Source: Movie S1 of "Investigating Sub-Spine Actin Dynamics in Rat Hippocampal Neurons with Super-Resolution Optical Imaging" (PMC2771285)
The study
The authors use PALM-based single-molecule tracking to follow actin filaments in dendritic spines of cultured rat hippocampal neurons, after first testing the method on the thin edge of other cells.

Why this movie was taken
It is part of that test. It shows the lamellipodium region of a living Xenopus fibroblast expressing actin fused to EosFP, with no drug treatment stated. EosFP turns from green to red under 405 nm light; only a few molecules are converted at a time and imaged with 532 nm excitation. Each sharp spot is one actin molecule in a filament; free actin diffuses too fast to form a spot. Spots can vanish by bleaching or by leaving the filament, and new ones are activated repeatedly. Single grey-scale panel. Exposure 400 ms, by default every 2 s; playback 40 times real time. No clock or scale bar. The red and yellow lines are not explained in the caption; one may mark the cell edge.

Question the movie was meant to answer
How do single actin molecules behave over time, near the cell edge and further inside?

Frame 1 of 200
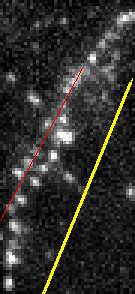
The leading edge of this fibroblast is built from a thin, flat actin meshwork, the lamellipodium. In such sheets generally, Arp2/3 complex nucleates branched filaments whose barbed ends face the membrane. Monomers add there, pushing the membrane outward, while membrane resistance and myosin pulling from behind drive the network rearward. Cofilin-assisted disassembly then returns subunits to the soluble pool. Actin-EosFP, converted a few molecules at a time, lets each sharp spot report one subunit held in a filament; unpolymerised actin diffuses too fast to register. Following spots will test whether subunits near the edge ride this flow, and whether those deeper inside move more slowly or for different lengths of time.

At this moment, filament-bound actin is concentrated in an oblique band that runs along the thin line and continues past both its ends, with sparser molecules on either side. This band is probably the filament-rich margin of the cell, though one frame cannot settle which side is outside. Most spots are compact, as expected for single incorporated subunits; the largest, brightest patch beside the band probably holds several neighbouring molecules, and the hazier stretches may be unresolved ones. Flow and turnover cannot yet be judged.

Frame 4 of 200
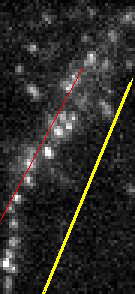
The actin network beside the thin line is probably already flowing rearward, away from a cell edge on the sparser side of the band. Over 6 s, the isolated molecule just below the bright patch keeps its brightness and takes small, consistent steps toward the line. Two molecules farther along the band shift the same way, as expected for subunits locked into one moving meshwork rather than diffusing. A spot beyond the line's upper end hardly moves, which argues against simple stage drift, but four frames cannot prove flow or fix the edge.

The bright patch spreads, then dims and resolves into several spots, supporting the earlier idea that it held multiple molecules. Bleaching or filament disassembly could have removed some of its signal. Other spots near the line vanish within 2 to 4 s while neighbours persist, so apparent lifetimes already differ between individual molecules. Any difference between edge and interior remains untested.

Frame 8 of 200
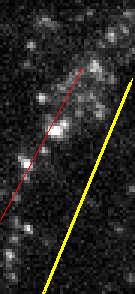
The actin network between the two lines is carrying its subunits away from the thick line, as expected for retrograde flow from a cell edge on that side. A molecule lying near the upper part of the thick line, and two neighbours lower in the band, step the same way for 6 to 8 s. The two neighbours come close to the thin line without passing it by frame 8, but other filament-bound molecules sit just across it and farther in, so that line is unlikely to be the cell edge.

Actin across the thin line behaves differently: a newly visible molecule and an older one farther in hold nearly still, with little or no movement in the flow direction. The band may therefore be where fast lamellipodial actin meets a slower inner network, rather than the extreme margin I first suggested.

The central cluster gains a bright molecule at once, probably by new photoconversion, while the molecule below it dims abruptly. That step fits bleaching but does not exclude dissociation of one of two overlapping molecules.

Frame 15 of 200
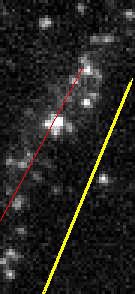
The actin sheet is still carrying filaments inward, now shown by one molecule that can be followed throughout. The subunit in the upper band keeps a near-constant pace for 14 s, from the thick-line side toward the thin line, as expected if it is locked into a network in retrograde flow. A fainter molecule appears just inside the thick line and moves the same way for about 8 s.

Across the thin line, several molecules appear and vanish within a few seconds without coherent inward travel. Bleaching or filament turnover could explain this, so a shorter actin lifetime there is not established. The central cluster loses brightness within 2 s, then recovers nearly in place, probably as bleached molecules are replaced by newly photoconverted ones.

Outside the thick line, one molecule stays still for about 12 s and another newly appears. If that line marks the cell edge, these may be stuck to the glass; otherwise some cell lies beyond it.

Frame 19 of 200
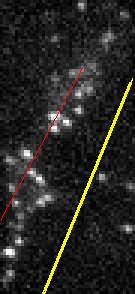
The actin network still flows inward within the strip, while actin at the thin line hardly advances. Just across that line's upper end, a molecule brightens by frame 16, holds its place, then dims by frame 19. A separate molecule on the outer side of the line's end also stays put at frames 15 and 16, so no filament is seen crossing there. Just across the line farther down, another molecule stays nearly in place for about 6 s. This fits fast lamellipodial actin giving way to a slower inner network, though no molecule here has been followed through the change.

The central cluster resolves into about three spots, supporting overlapping molecules rather than one aggregate. Its member nearest the thick line creeps inward throughout, so flow continues there. The bright upper-band molecule loses its sharp signal within 2 s while neighbours persist, so bleaching or dissociation acted on it individually. By frame 19 a new pair appears lower in the band, likely newly photoconverted.

Beyond the thick line, the earlier molecule stays put and another holds still from frame 17. Their stillness argues against stage drift causing the inward motion, but not whether they lie inside the cell.

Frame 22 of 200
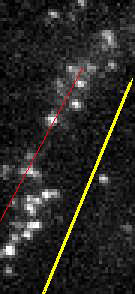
The actin sheet is still flowing inward and is now gaining visible subunits in its lower band. Between the lines, two upper-band molecules creep toward the thin line over these 6 s, and one in the lower band does the same from frame 20. Around that lower molecule several new spots appear, more of them by frame 22. A burst of photoconversion or locally denser filaments could explain this; it need not mean new polymerisation.

The inner actin still shows no matching flow. The molecule just across the thin line keeps its place, if anything edging back toward the line, as it dims, and one farther in stays still for 4 s. Two inner spots last only a single frame. The brightest molecule at the band's lower end also barely moves, so flow is not uniform even there.

The central cluster falls to one main spot, so its members were lost separately. Beyond the thick line, one molecule holds still while two others dim or vanish in place, as bleaching would produce, though detachment is possible.

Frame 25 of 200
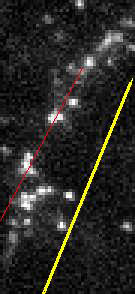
The lower-band actin network is now flowing inward as a group: over these 6 s several clustered molecules shift together toward the thin line and keep their arrangement, while an upper-band molecule creeps the same way. Shared motion among neighbours supports subunits held in one connected meshwork. The molecule sitting on the thin line shows no inward advance, so slowing there still fits.

Two new molecules appear by frame 25 just inside the thick line, where that strip had been nearly empty. They show filament-bound actin, or at least slowed actin, close to the presumed edge; photoconversion alone could reveal older subunits, so fresh polymerisation is not shown. If they belong to the flowing sheet, they should move inward next.

The brightest lower-end molecule is lost within 2 s, as bleaching or dissociation would produce. Beyond the thick line, one molecule disappears and returns in nearly the same place, which suggests EosFP blinking. Brief losses elsewhere therefore cannot all be read as bleaching or filament turnover.

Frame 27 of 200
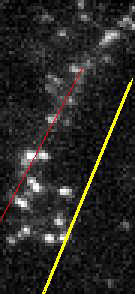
The actin network beside the thick line is flowing inward, as predicted if the two molecules that had just appeared there belonged to the sheet. Both step away from that line together over these 4 s, staying bright and roughly the same distance apart, while the clustered molecules ahead of them also advance toward the thin line. Rearward flow therefore seems to span the whole lower strip, consistent with subunits carried in one lamellipodial meshwork.

Another molecule appears close to the thick line at frame 26 and edges inward, and a further one is visible against the line itself by frame 27. Filament-bound actin thus reaches at least that far, though photoconversion, not new assembly, may have revealed it. Beyond the line, the isolated molecule fades in place, still without flow.

Just below the middle of the thin line, a cluster separate from the earlier central one dims at frame 26 and then shows two bright molecules at frame 27, probably newly activated. Hazy signal just inside the line's upper half changes too quickly to track, so inner motion and lifetime remain unresolved there.

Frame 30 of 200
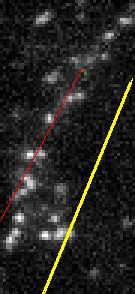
The actin sheet keeps flowing inward from the thick line but slows at the thin one, now with both behaviours visible over the same 6 s. Three molecules near the thick line first advance together, as in a connected meshwork; the outermost then merges into a broader patch, so only the other two stay traceable. Meanwhile, two bright molecules flanking the thin line barely shift, and one just across its upper half only creeps. This strengthens the case for faster actin joining a slower inner network.

Another molecule near the thick line nearly disappears within 2 s, then a bright spot returns farther inward, roughly where flow would have carried it. Blinking of a still-bound subunit fits, though activation of a neighbour is possible. A molecule beyond the thick line also blinks, but in place.

The new patch spreads onto and faintly past the thick line, probably from fresh photoconversion. That line may therefore only approximate the cell edge.

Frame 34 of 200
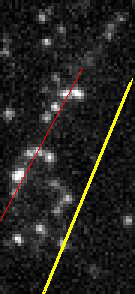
The actin sheet keeps flowing inward from the thick line while actin at the thin line stays slow. The clearest lower-strip molecule vanishes at frame 31, returns farther inward at frame 32 and keeps creeping the same way to frame 34, as expected of one subunit blinking in a moving meshwork. Over the same 8 s, the bright pair on the upper thin line moves only about a third as far, and the pair midway along it holds still for 6 s. A molecule well inside stays put throughout, so persistence there does not require flow.

The cluster's brightest point also jumps across the thin line in steps larger than this flow. Loss of some molecules and activation of others probably explains that better than transport.

New molecules form a hazy arc just inside the thick line, but their flickering is too rapid to link safely. Beyond the line, a molecule varies in brightness without moving, again consistent with blinking of immobile EosFP.

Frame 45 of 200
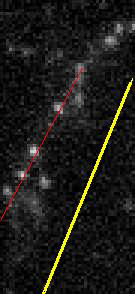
The actin at the thin line now behaves as a nearly stationary network, while visible flow beside the thick line fades. One molecule just across the thin line's upper half holds its place for about 14 s, and another, midway along, for 8 s. A third, lower down, stays put, disappears at frame 43 and reappears in almost the same spot, as blinking would produce. Such stillness fits flowing lamellipodial actin meeting a slower, perhaps adhesion-anchored or bundled, inner network.

Deeper inside, one molecule fades in place over roughly 14 s, so inner actin can persist; the brief inner spots seen earlier do not define its lifetime.

Between the lines, most bright lower-strip molecules vanish by frame 41. A faint one near the thick line seems to step inward by frame 43, only weak evidence that flow continues. Because many inner spots are lost too, bleaching outpacing photoconversion probably explains the thinning better than local network collapse, though filament disassembly could contribute.

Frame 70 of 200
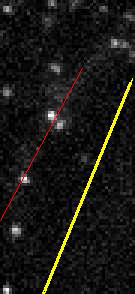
The actin sheet still carries filaments to the thin line, where one is now seen to stop. A molecule partway across the lower strip at frame 45 advances steadily for about 18 s and covers most of its distance to the line. From frame 57 to 70, about 26 s, it creeps at roughly a tenth of that pace, vanishing for single frames as EosFP blinking would produce. If it is one molecule throughout, this is the best evidence so far that moving actin joins a nearly stationary network. Anchoring to adhesions or bundling could hold it. A row of molecules also appears beyond that line's lower end by frame 62, and one of them keeps its place from frame 66 to 70.

Midway along the line, molecules build into a hazy cluster by frame 57, mostly vanish by frame 62, and two sharp ones remain at frame 70. Photoconversion and bleaching, or blinking, could produce this without new assembly.

Farther out, the strip loses nearly all its visible filaments, and only a faint, almost still molecule lies near the thick line by frame 70. Molecules deep inside stay numerous, so my earlier preference for bleaching now looks weaker: local disassembly or edge withdrawal may have thinned the outer strip.

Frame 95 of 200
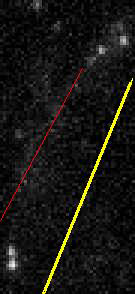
The actin network no longer divides simply into a moving outer strip and a still inner zone. Between the lines, where earlier molecules travelled inward, a bright one holds its place from frame 83 to 91, about 16 s, and is gone by frame 95. A fainter one nearer the thick line also hardly moves from frame 70 to 73. Flow may have slowed or stalled there, or these filaments may be anchored or left on the glass; two molecules cannot decide.

Beyond the thin line's upper end, by contrast, a molecule seems to step inward from frame 87 to 95, much as another did from frame 70 to 78. Slow retrograde flow therefore probably persists there, if these are the same molecules at each step.

Along the thin line, sharp molecules present until frame 78 largely give way to faint haze by frame 95, while below its lower end one stays put from frame 70 to 78 and a later one from 91 to 95. With inner spots also scarcer, bleaching or reduced photoconversion regains weight against a purely local loss of filaments.

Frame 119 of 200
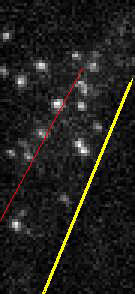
The actin sheet has visible filaments between the lines again, and inward flow can be seen there once more. A molecule in the upper strip, near the thin line, seems to step inward from frame 107 to 119, about 24 s. A second joins by frame 115 and shifts the same way, as expected of subunits in one meshwork. A molecule nearer the thick line may move farther over the last 8 s, but it ends beside a close neighbour, so that link is uncertain. Just across the thin line, a bright molecule holds still over those 8 s, again fitting flow that slows on reaching inner actin.

Molecules become more numerous deep inside as well as between the lines, so renewed photoconversion explains much of this increase, and new polymerisation is not shown. It does not account for the whole change: the outer strip now shows about two molecules for every three deep ones, against about one for every eight from frame 51 to 70. The strip had therefore probably thinned for real and has filled again, perhaps as the edge advanced or filaments became denser near it. Beyond the thick line only one molecule shows, at frame 107, and none by frame 119, which supports a cell edge near that line.

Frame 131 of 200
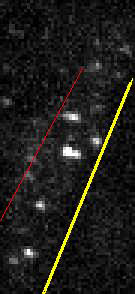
The actin sheet is plainly in retrograde flow, and it still slows at the thin line. Between the lines, one molecule moves inward in near-equal steps from frame 119 to 131, crossing about half the strip in 24 s and staying bright to the end. Its neighbour above shifts the same way, though overlap with other molecules makes that link less certain. Over much of the same period, a molecule midway along the thin line and another near its upper end barely move, and one deeper inside holds nearly still. Flow is not stalled now, although this cannot show whether it had been at frame 95.

Flow also reaches the lower strip, where a newly visible molecule steps inward from frame 125 to 129. Another appears against the thick line by frame 127 and lies farther in by frame 131, as expected if filaments enter the flow near the edge.

A bright patch appears in the strip by frame 131 while most inner molecules fade. Chance photoconversion and bleaching could contribute to that imbalance, so it does not establish faster inner turnover.

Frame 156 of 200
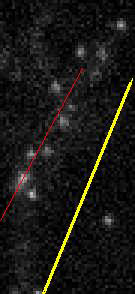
The actin sheet is still delivering filaments toward the thin line, where they slow. A molecule in the upper strip moves inward in similar steps until about frame 141, barely advances at frames 142 and 143 just short of the line, and is then lost; a molecule across the line at frame 148 cannot safely be linked to it. Another, against the thick line at frame 131, probably follows the same course until frame 139. The bright patch also travels: its members move inward together, and the last one seen reaches the inner quarter of the strip by frame 140. It was therefore probably a few molecules held in one moving meshwork. By contrast, a molecule on the lower thin line stays put from frame 148 to 156, about 16 s, and one near its upper end does so from frame 135 to 143.

By frame 156 most sharp molecules lie along the thin line, while the strip near the thick line is almost empty. Molecules deep inside stay about as numerous meanwhile, so sparse photoconversion alone does not explain the emptying. Less assembly near the edge, edge withdrawal or filament loss could, while bundling or adhesions may retain arrivals at the line; the frames do not separate these.

Molecules reappear beyond the thick line, one nearly still from frame 152 to 156, so their absence at frame 119 was weak evidence for a cell edge.

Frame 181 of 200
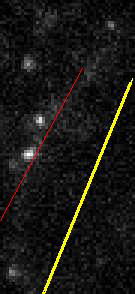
The actin sheet keeps flowing inward until it meets the thin line, where filaments hold almost still. Near the thick line, a molecule steps inward from frame 160 to 164. Two more, between the lines, shift the same way from frame 169 to 173, as subunits in one meshwork should. The lower one is gone by frame 175. The upper one reaches the outer side of the thin line by frame 176, disappears for one frame, then shows there from frame 178 to 180 with little further advance. If it is the same molecule blinking, it slowed sharply on meeting the line.

Just across the thin line beside them, a bright molecule keeps its place from frame 169 to 181, about 24 s, although overlapping or blinking neighbours could contribute to that spot. This supports bundling or adhesions holding actin there.

Deeper inside, a molecule creeps inward from frame 173 to 181 at perhaps half the strip's pace, if it is the same one throughout. The inner network may therefore be slow rather than fixed everywhere.

Beyond the thick line, the still molecule brightens, then fades in place by frame 169 and is gone by frame 173, which fits bleaching of EosFP stuck to the glass.

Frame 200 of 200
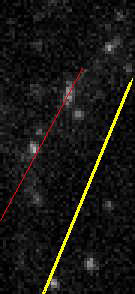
The actin sheet ends the movie still flowing inward and slowing at the thin line. In the upper strip, one molecule steps inward from frame 185 to about 192, and another from frame 194 to 200, about 12 s, while one on the thin line barely moves from frame 187 to 194. The cluster just inside that line persists as its members change, fitting retention by bundling or adhesions.

Not all strip actin flows: beyond the thin line's upper end, a molecule holds still from frame 191 to 197.

Beyond the thick line, a faint, hazy molecule drifts unevenly toward that line from frame 182 to 191, stepping back outward at times. A brighter one then holds still close by at frames 192 to 196 and again at frame 200, and two or three molecules show in that region by the end. Uneven drift of a hazy spot fits loosely held label as well as flow, so EosFP on the glass remains possible and an edge farther out is not shown.

Flow is thus faster near the edge than at the thin line, but blinking, bleaching and sparse photoconversion leave regional filament lifetimes unresolved.

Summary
In this fibroblast, filament-bound actin moves inward through the thin edge sheet and slows as it nears the thin line, about halfway across the view. In lamellipodia generally, subunits add at the membrane and the meshwork is carried back by membrane resistance and myosin. Assembly and motors were not visible here.

Between the lines, one molecule travelled inward at a near-constant pace from 14 to 28 s. From 48 to 52 s, neighbours in the lower strip moved together, as subunits in one meshwork should. One molecule advanced from 88 to about 106 s, then almost stopped at the thin line until 138 s. Meanwhile the outer strip lost most of its visible molecules while deep ones stayed numerous, and the few left there hardly moved until about 180 s. The strip filled again by about 240 s and flowed steadily until about 280 s, then thinned again from about 300 s. Photoconversion, blinking and bleaching changed which molecules were visible throughout, but they should affect deep actin too, so the filament population near the edge probably changed as well. Some flow, and slowing, continued to the end, at 398 s.

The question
The movie answers the question partly. Nearer the presumed edge, actin molecules mostly move inward steadily, often alongside neighbours (frames 8 to 15, 25 to 34, 119 to 140). Across the strip, typical speed falls gradually toward the thin line, and at that line and further inside most molecules are nearly still, although one deeper molecule crept inward at perhaps half the strip's pace (frames 173 to 181). Two molecules were followed from flow into near-arrest (frames 45 to 70, 168 to 180), if blinking did not hide a change of molecule. Still molecules beyond the thick line and deep inside rule out stage drift as the cause.

Individual spots stay visible from about 2 s to almost a minute, but bleaching, blinking and overlap prevent a firm comparison of filament lifetimes. Many links between frames are uncertain, and the cell edge was never identified independently.

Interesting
First, actin slows to near-arrest at the thin line, where filaments also stay concentrated. This could be a lamellipodium-to-lamella boundary. In other spreading cells, new adhesions slow the flow locally and set that boundary (PMC2535565). I am confident of the slowing, but not of its cause. Imaging paxillin and myosin II together with tracked actin, with and without blebbistatin, would test it.

Second, the outer strip empties, refills and empties again relative to deep actin (sparse around frames 51 to 80, full at 111 to 145, sparse from 151). The edge may withdraw and advance, or assembly near it may vary. I am fairly confident of the change in molecule numbers, especially the refilling and second emptying, and not of its cause. A membrane marker with steady activation would separate these.

Third, some molecules hold still within the strip (frames 83 to 91) or beyond the thick line. They may be filaments gripped by nascent adhesions, or EosFP stuck to the glass; one outside molecule drifted unevenly inward (frames 182 to 191). Confidence is low. TIRF imaging with vinculin, plus cell-free and monomeric EosFP controls, would help separate these.

